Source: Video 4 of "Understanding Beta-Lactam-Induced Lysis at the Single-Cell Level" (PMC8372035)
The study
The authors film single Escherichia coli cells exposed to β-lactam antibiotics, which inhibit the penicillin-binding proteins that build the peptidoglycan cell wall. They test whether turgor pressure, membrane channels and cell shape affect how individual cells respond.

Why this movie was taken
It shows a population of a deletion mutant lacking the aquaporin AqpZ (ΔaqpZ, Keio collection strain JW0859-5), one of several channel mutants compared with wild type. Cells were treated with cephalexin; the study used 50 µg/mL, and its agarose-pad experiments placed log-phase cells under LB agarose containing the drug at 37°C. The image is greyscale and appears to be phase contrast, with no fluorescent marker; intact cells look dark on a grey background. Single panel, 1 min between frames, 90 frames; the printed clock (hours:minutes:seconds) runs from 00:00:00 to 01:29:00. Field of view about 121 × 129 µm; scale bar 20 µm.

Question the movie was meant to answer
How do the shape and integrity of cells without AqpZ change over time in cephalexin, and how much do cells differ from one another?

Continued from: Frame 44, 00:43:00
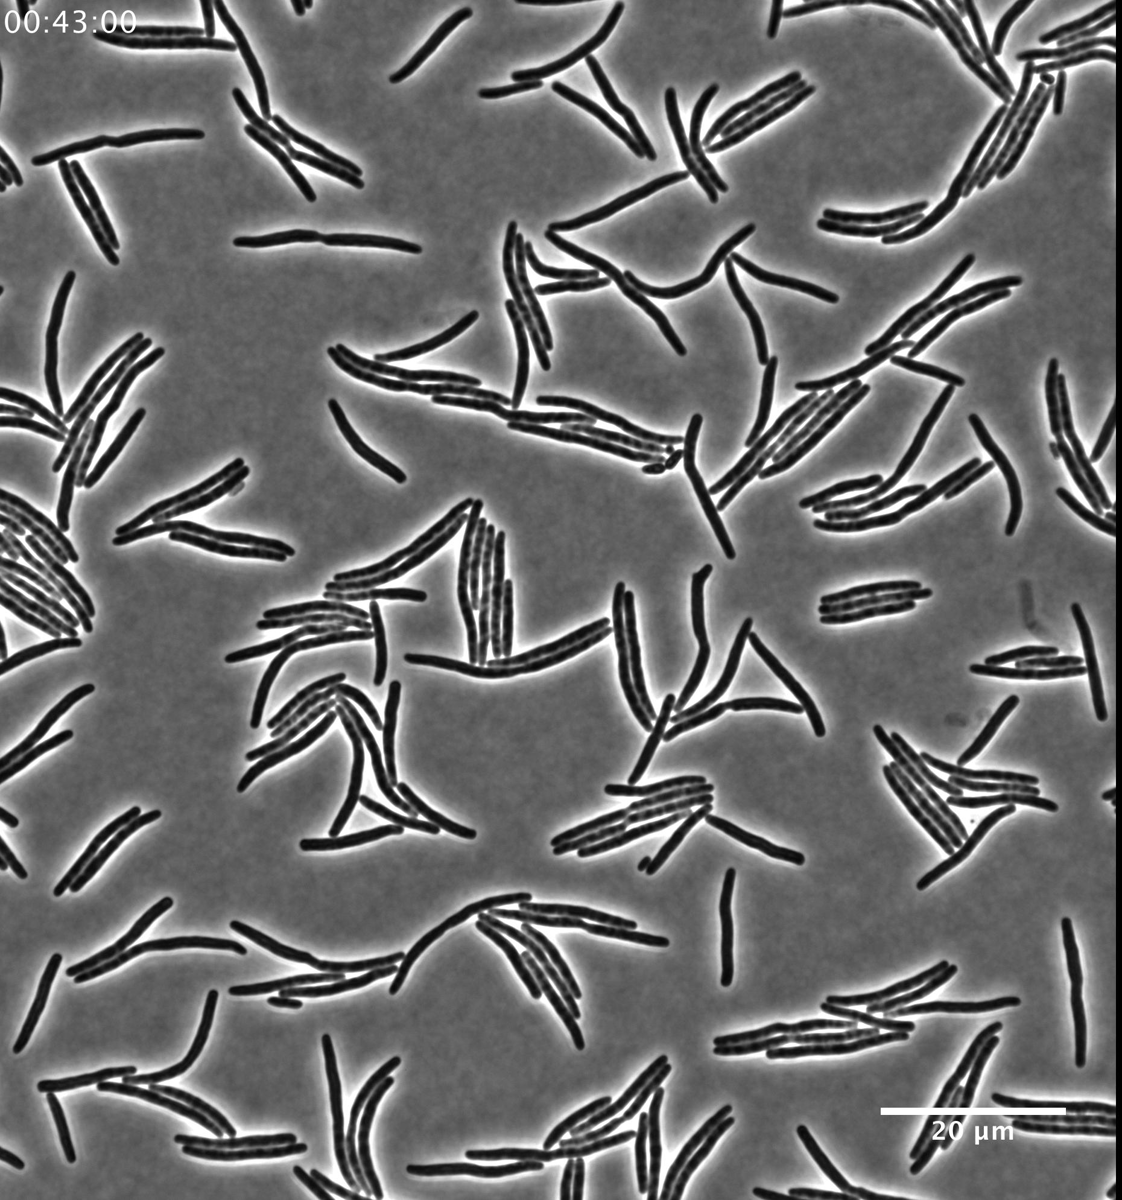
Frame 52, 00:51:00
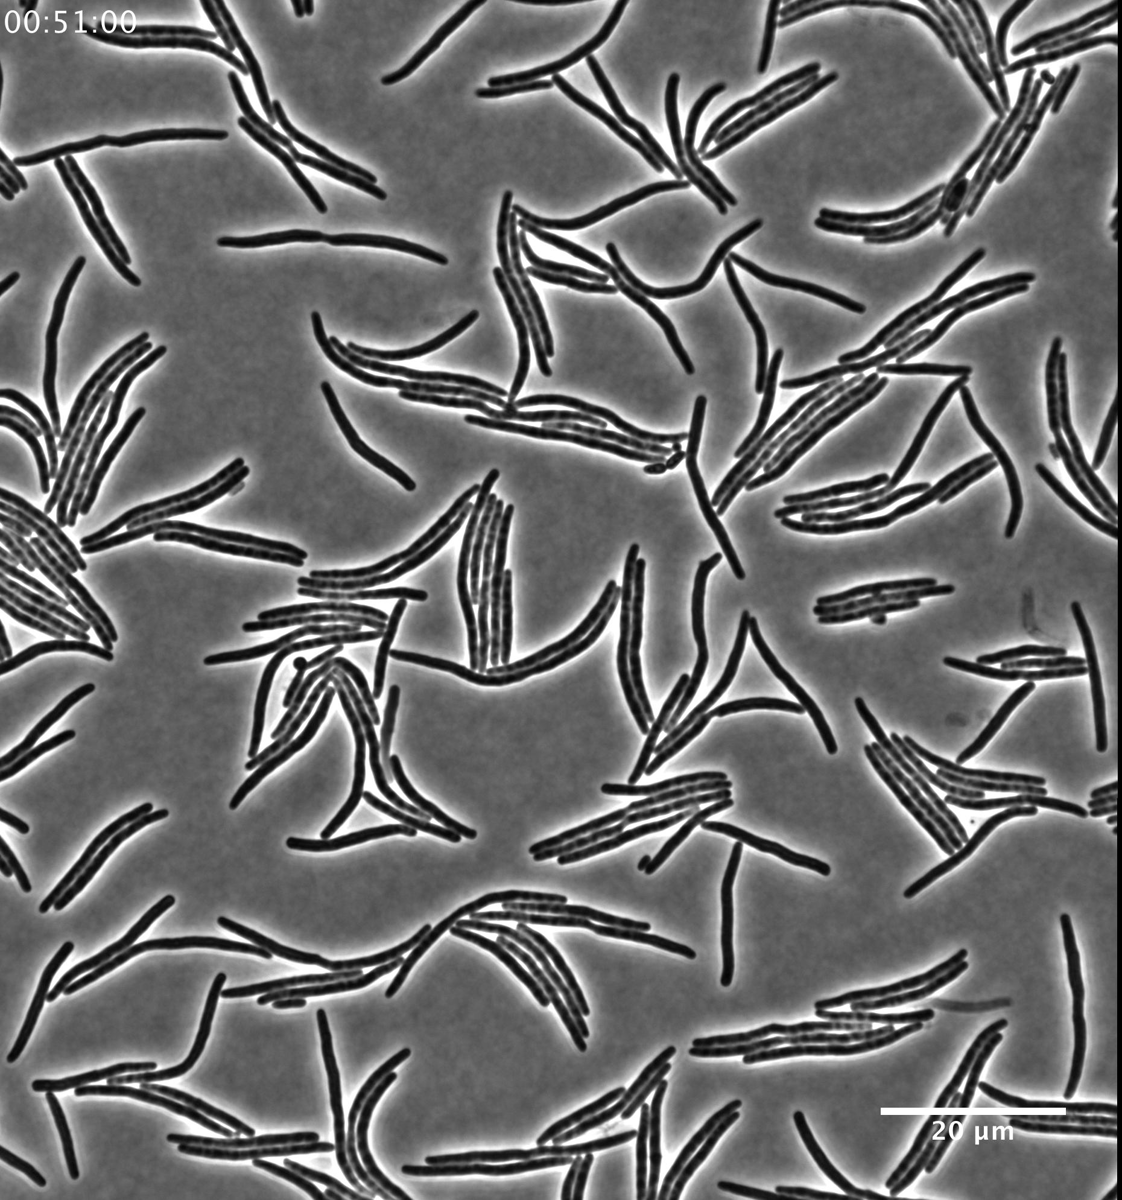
Wall failure is now spreading through the filamenting population, and it takes two forms: bulging and lysis. In the arched group left of centre, a phase-dark round body protrudes by 47 min and persists for at least four minutes beside paler material. In the curved stack near the upper right, a swelling appears by about 48 min and is still dense at 51 min. A third body, in a stack near the bottom edge, is dense from 47 to 50 min and gone by 51, leaving an emptied cell, so bulging can lead on to lysis. Probably membrane and cytoplasm are being pushed by turgor through a gap in the peptidoglycan, until the membrane tears. Wild-type cells in cephalexin also bulge and show wall fractures after about 30 min of filamentation (PMC7082316). AqpZ is therefore not needed for bulging; water could enter through the bilayer.

Other cells lose density with no bulge resolved. One beside the arch dims from 46 min over several minutes, whereas a filament in the lower-right stack pales between 47 and 48. Breach size may decide how fast a cell empties. Isolated survivors still lengthen 21 to 28% in 8 minutes, so failure comes during growth; continued elongation may add damaged or blocked division sites.

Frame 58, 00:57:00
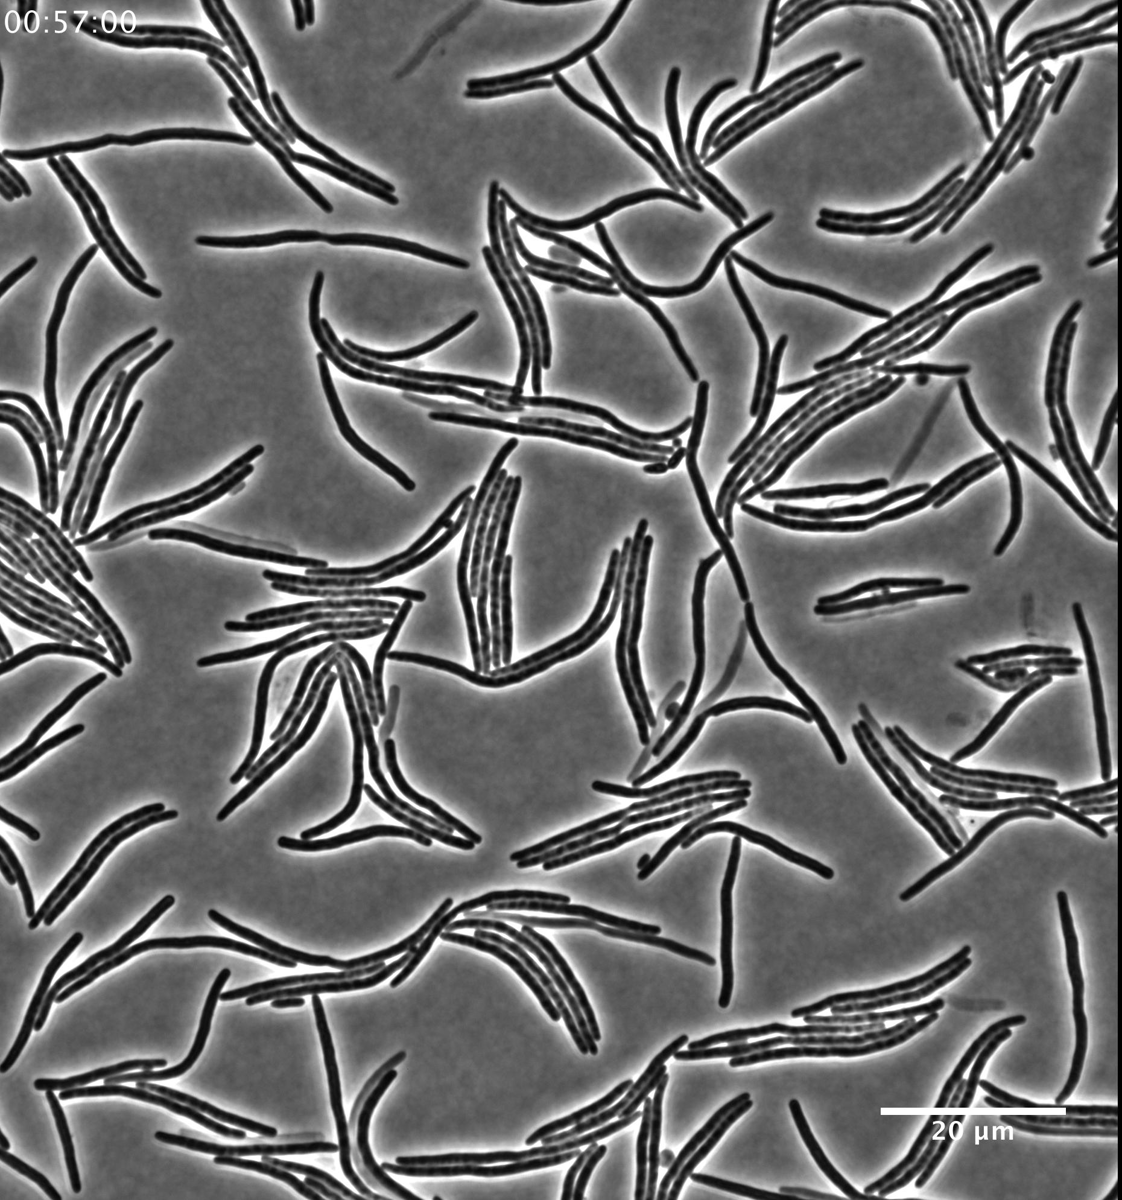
Wall failure is accelerating, and the bulge is now clearly a stage on the way to lysis in some cells. In the small isolated group right of centre, a cell carries a lateral bulge from 51 to about 54 min, then empties by 55 min. In the pair left of centre, a bulge appears around 54 min and one partner soon pales. The arch's round body lasts until about 55 min before disappearing, so bulge lifetimes differ severalfold. An exposed membrane probably holds until it ruptures.

Other filaments, including one at the top edge, pale without a bulge I can resolve. Fresh protrusions have also appeared in the upper-right stack. Isolated survivors still lengthen about 17 to 20% in 6 minutes, the longest reaching roughly 29 µm, so failure accompanies growth rather than arrest. Cells touching ghosts often stay dense, which points to cell-specific wall damage; AqpZ's contribution remains unresolved.

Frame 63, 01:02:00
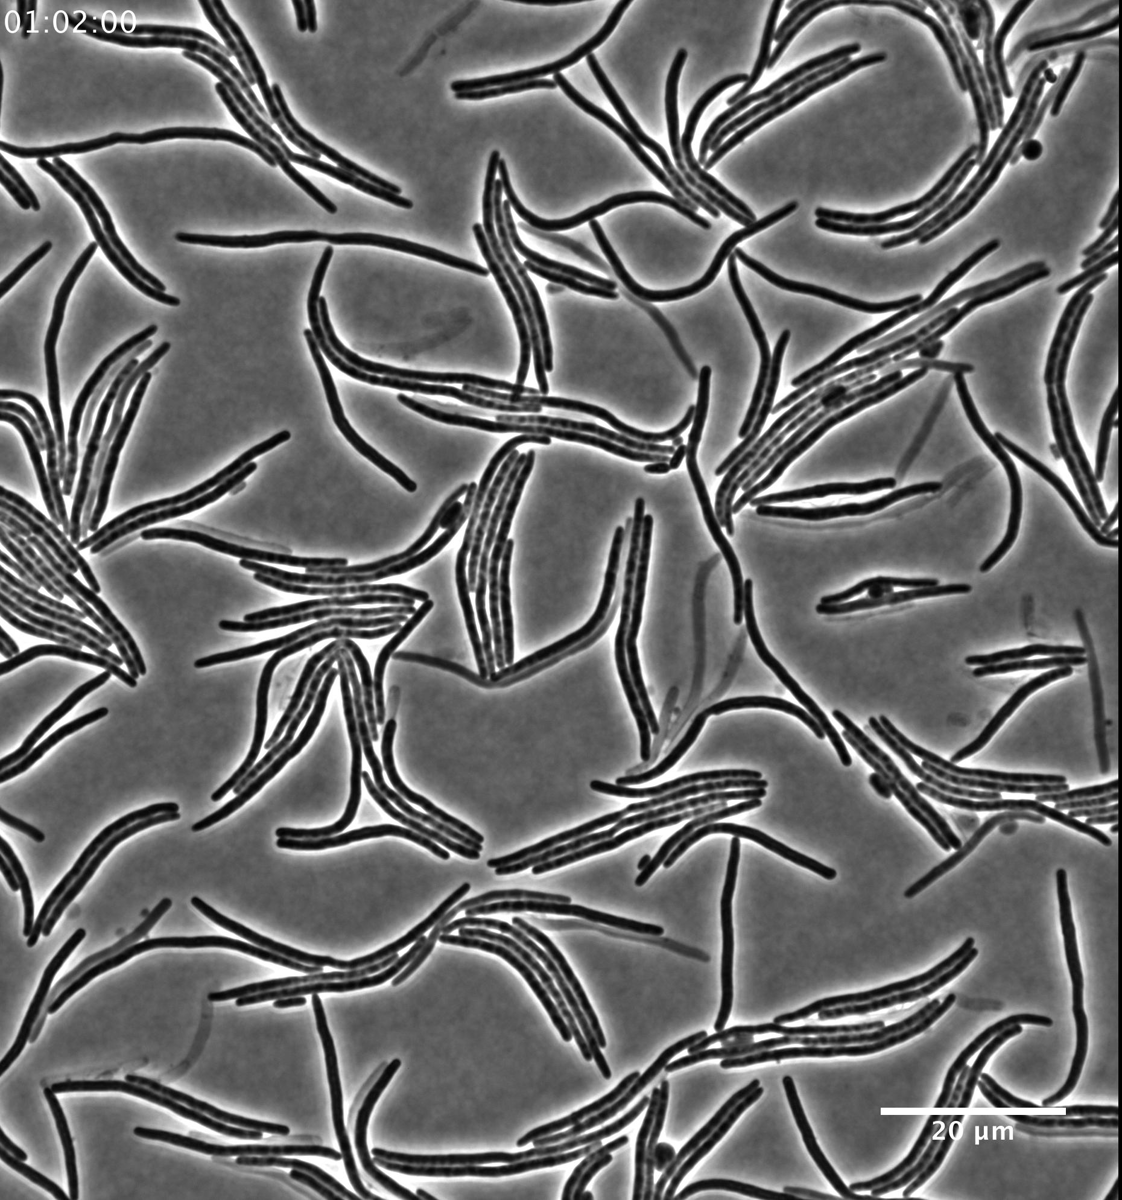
Bulging has become the common prelude to lysis, and deaths now outpace those of earlier intervals. In the lower-left group, a filament bulges at 58 min and is a ghost by 59. At the tip of the right-hand stack, a cell bulges mid-length at 58 min, its arms splay around the body by 60, and it empties by 61. This fits a wall gap at a blocked division site: the stiff rod loses continuity there and becomes a hinge, while membrane holds the contents until it tears.

The isolated bulging pair lasts the whole interval. Its bulge enlarges yet the pair hardly lengthens, so new volume may be going into the bulge. The upper-right round body also swells, so water still enters without AqpZ.

Other filaments empty with no large bulge. The lone one near the right edge pales end to end between 59 and 60 min, implying a continuous cytoplasm, and two bodies under about 1 µm appear beside its sidewall in the same minute. They may be membrane shed through a lateral breach. Intact filaments keep growing; the longest gained about 15%, to 34 µm.

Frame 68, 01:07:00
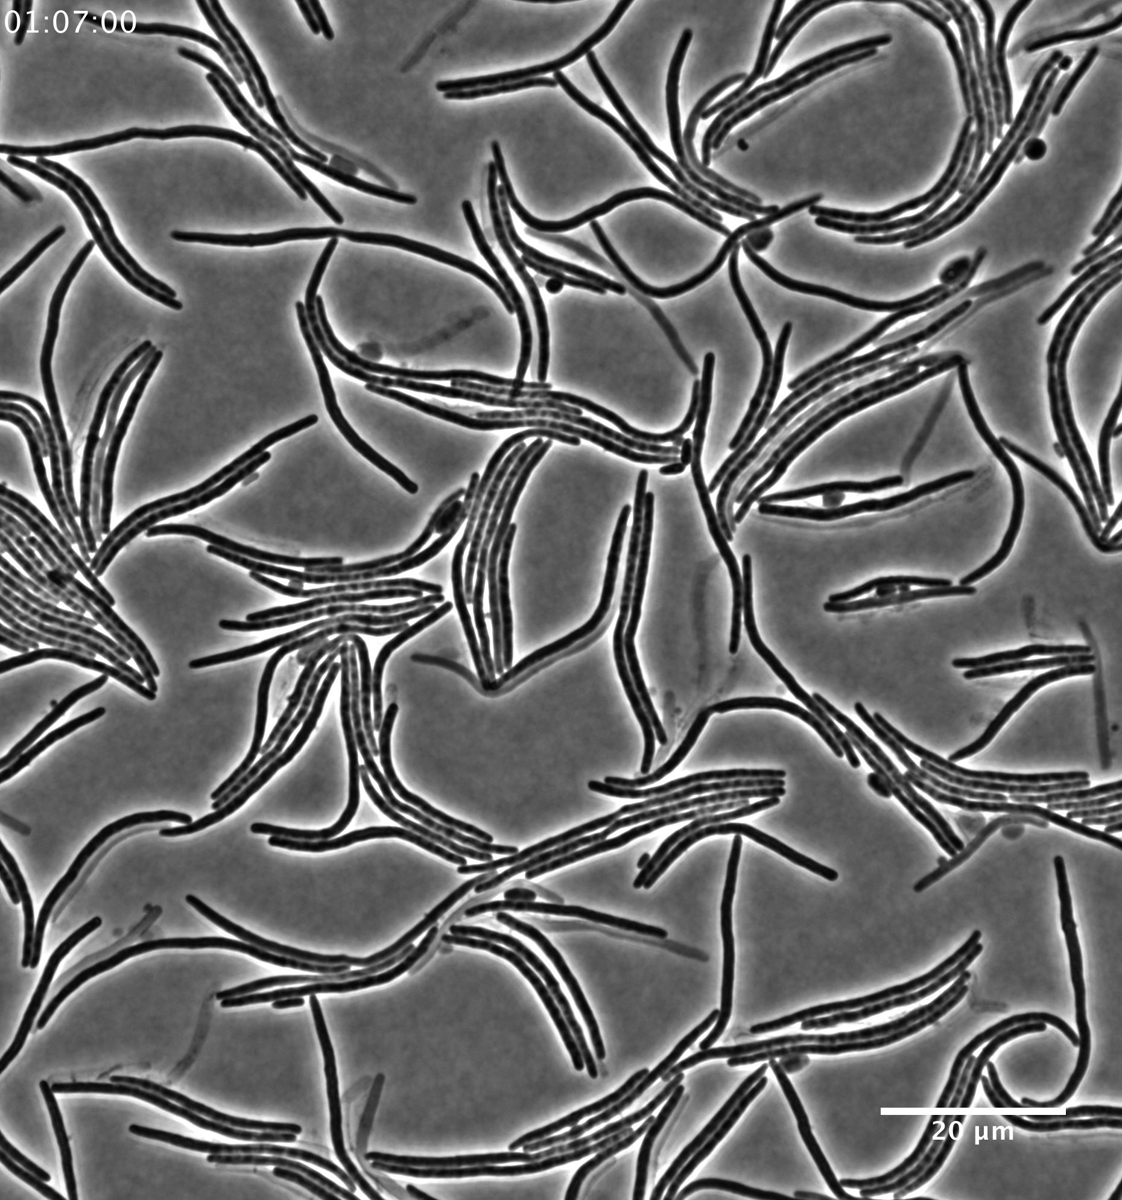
Bulging and lysis are still spreading, and bulging seems to mark the end of a cell's elongation. In the pair beneath the upper-right stack, a round body appears between the partners at 64 min and bows them apart. The shorter partner then barely lengthens, while the longer gains roughly 15% over the interval. The shorter one probably owns the bulge. The older isolated bulging pair also stays the same length, so turgor-driven volume probably enters the membrane bulge instead of stretching the sidewall.

Bulge lifetimes remain variable: two in the upper-right stack last until 65 min and vanish by 66, as a filament at its tip pales, whereas one in the left fan appears at 64 min and its cell is a ghost by 65. New bulges form beside the upper-right stack by 66 min and at a filament crossing by 67. Intact cells continue growing, the longest reaching about 38 µm. Loss of AqpZ prevents neither outcome; its effect on timing needs wild type.

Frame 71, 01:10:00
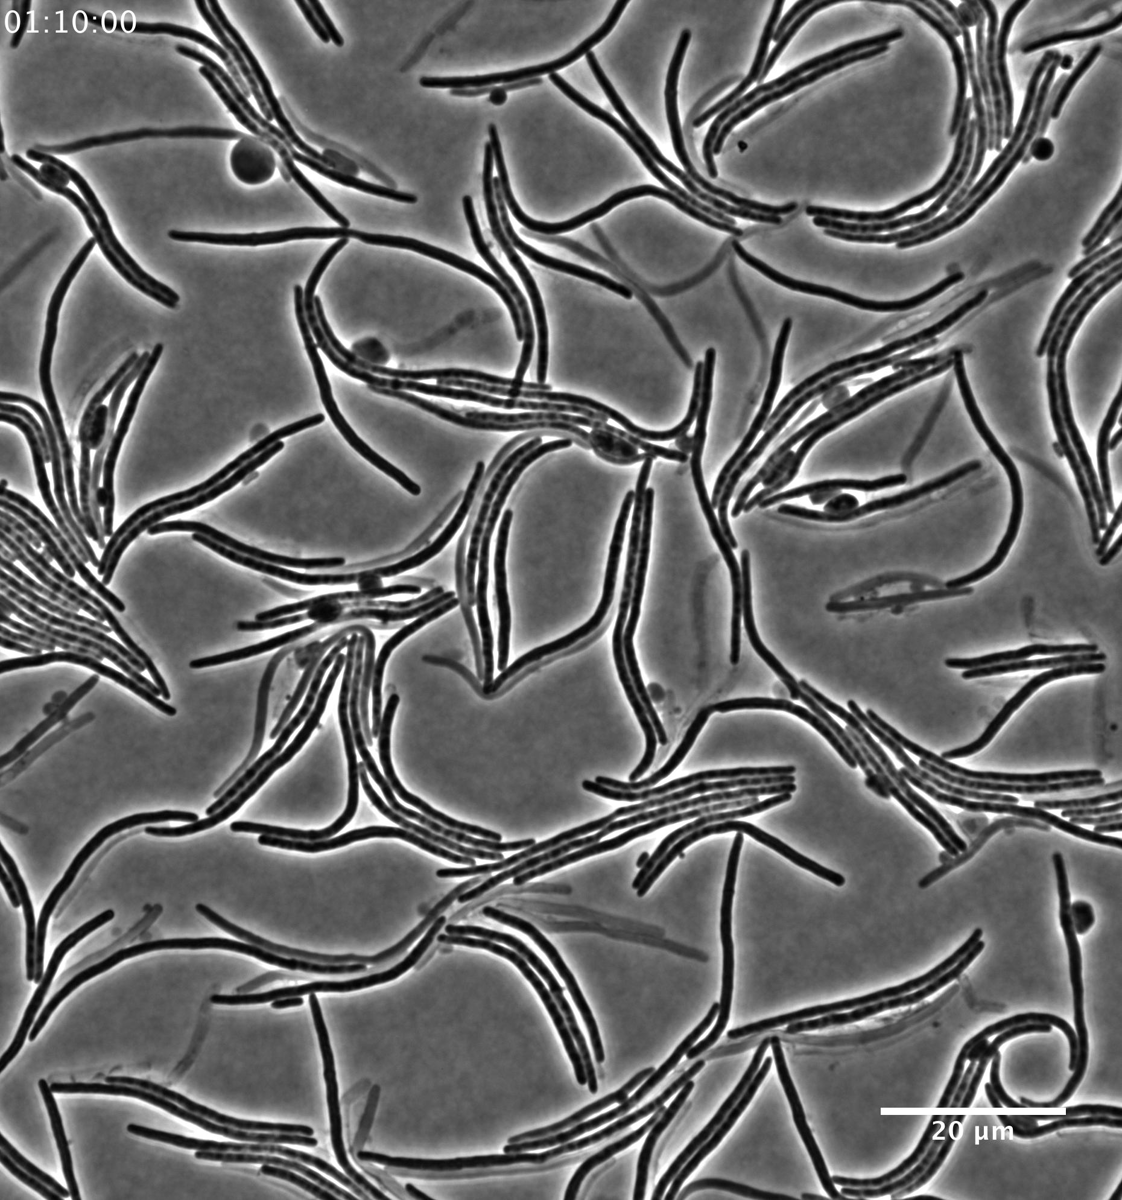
Wall failure is now widespread: at least half a dozen new bulges appear in three minutes while older ones burst. The clearest is on the long filament near the upper left, where a body emerges by 69 min and reaches about 5 µm by 70 min as the attached arm pales. Cytoplasm is probably moving into the bulge while water enters and dilutes it. If the body is roughly spherical, it holds more volume than the rod could supply, so water influx is rapid even without AqpZ.

Bulge lifetimes still vary. The body under the lower-right stack enlarges at 68 min and its cell is a ghost by 69. In the long-lasting isolated pair, one filament stays dense until 69 min and is pale by 70, while its partner, already dimming, stays grey as a body grows from its far side. At the bulged crossing, the filament whose body has vanished starts paling at 68 min and the filament meeting it is still dense, then pales by 69. Because the filaments empty one after the other, each is probably a separate cell that fails by itself. Some intact filaments still lengthen slightly.

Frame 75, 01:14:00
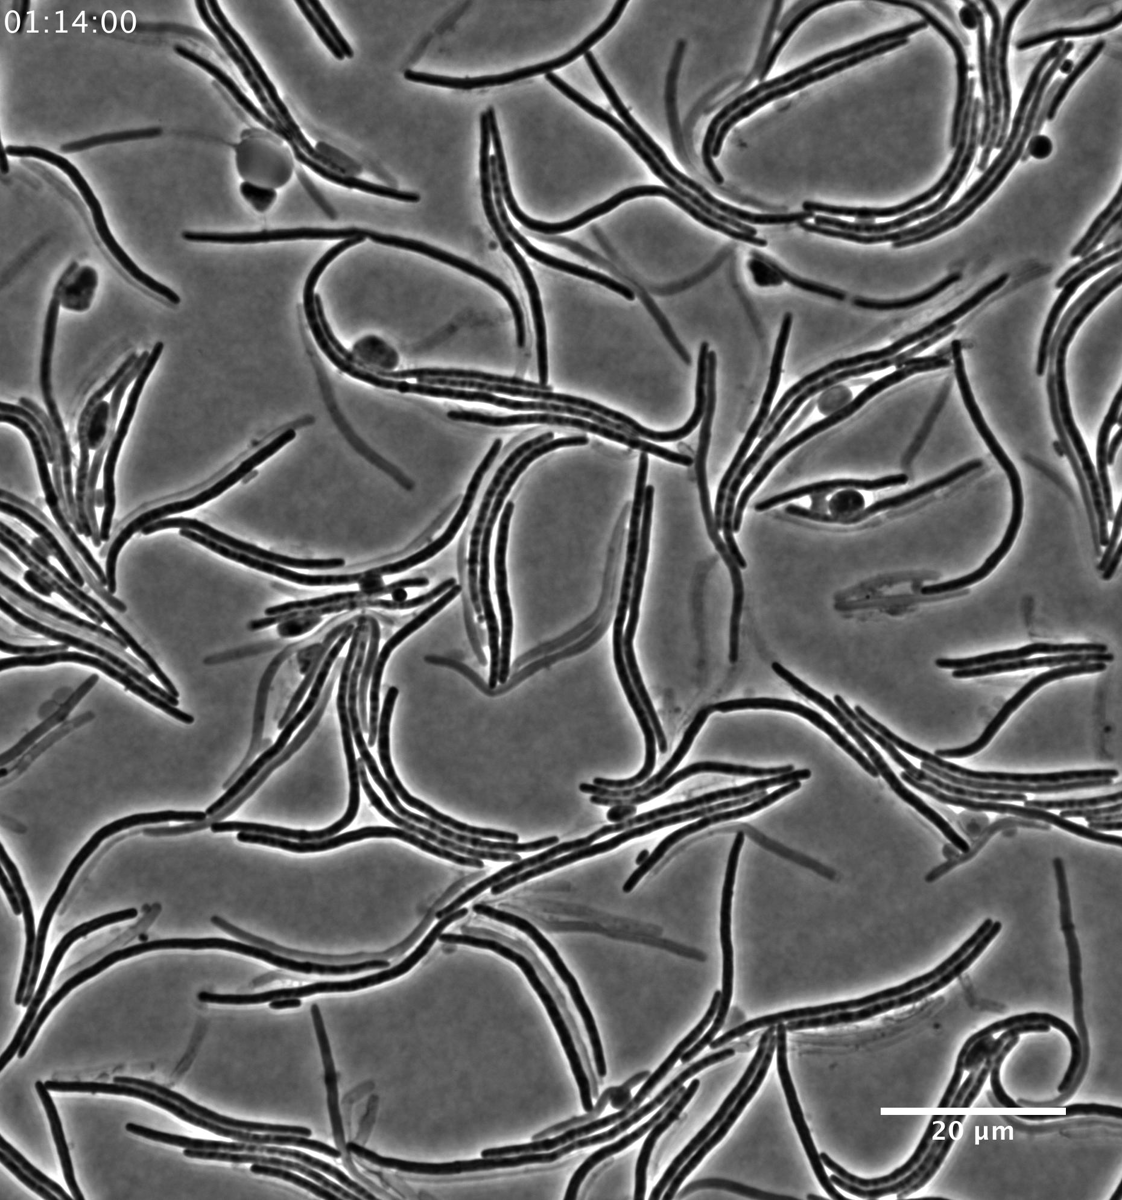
Wall failure continues to empty the population, at widely different speeds. The roughly 5 µm body on the long upper-left filament widens to about 6 µm by 72 min and is pale by 73. It probably took up more water or leaked cytoplasm through a damaged membrane while retaining its outline, so paling need not mean immediate collapse. At 73 min a dense cap appears against it, joined by a thin strand to the long filament running beneath. The cap is therefore probably that second cell's own bulge, pressed against the first, and its density shows that its contents are still held.

In the central stack, a body wedges neighbours apart at 72 min and disappears by 73, whereas the right-edge bulge lasts through 73 before its filament pales by 74. Other filaments empty with no bulge resolved, including one arm of the central V by 71. Two single filaments show dense bodies at or near an end by 73, suggesting that weak sites are not confined to midcell. The large left stack also splays around new bulges. Some intact filaments still lengthen slightly, so the drug's effects remain asynchronous among cells lacking AqpZ.

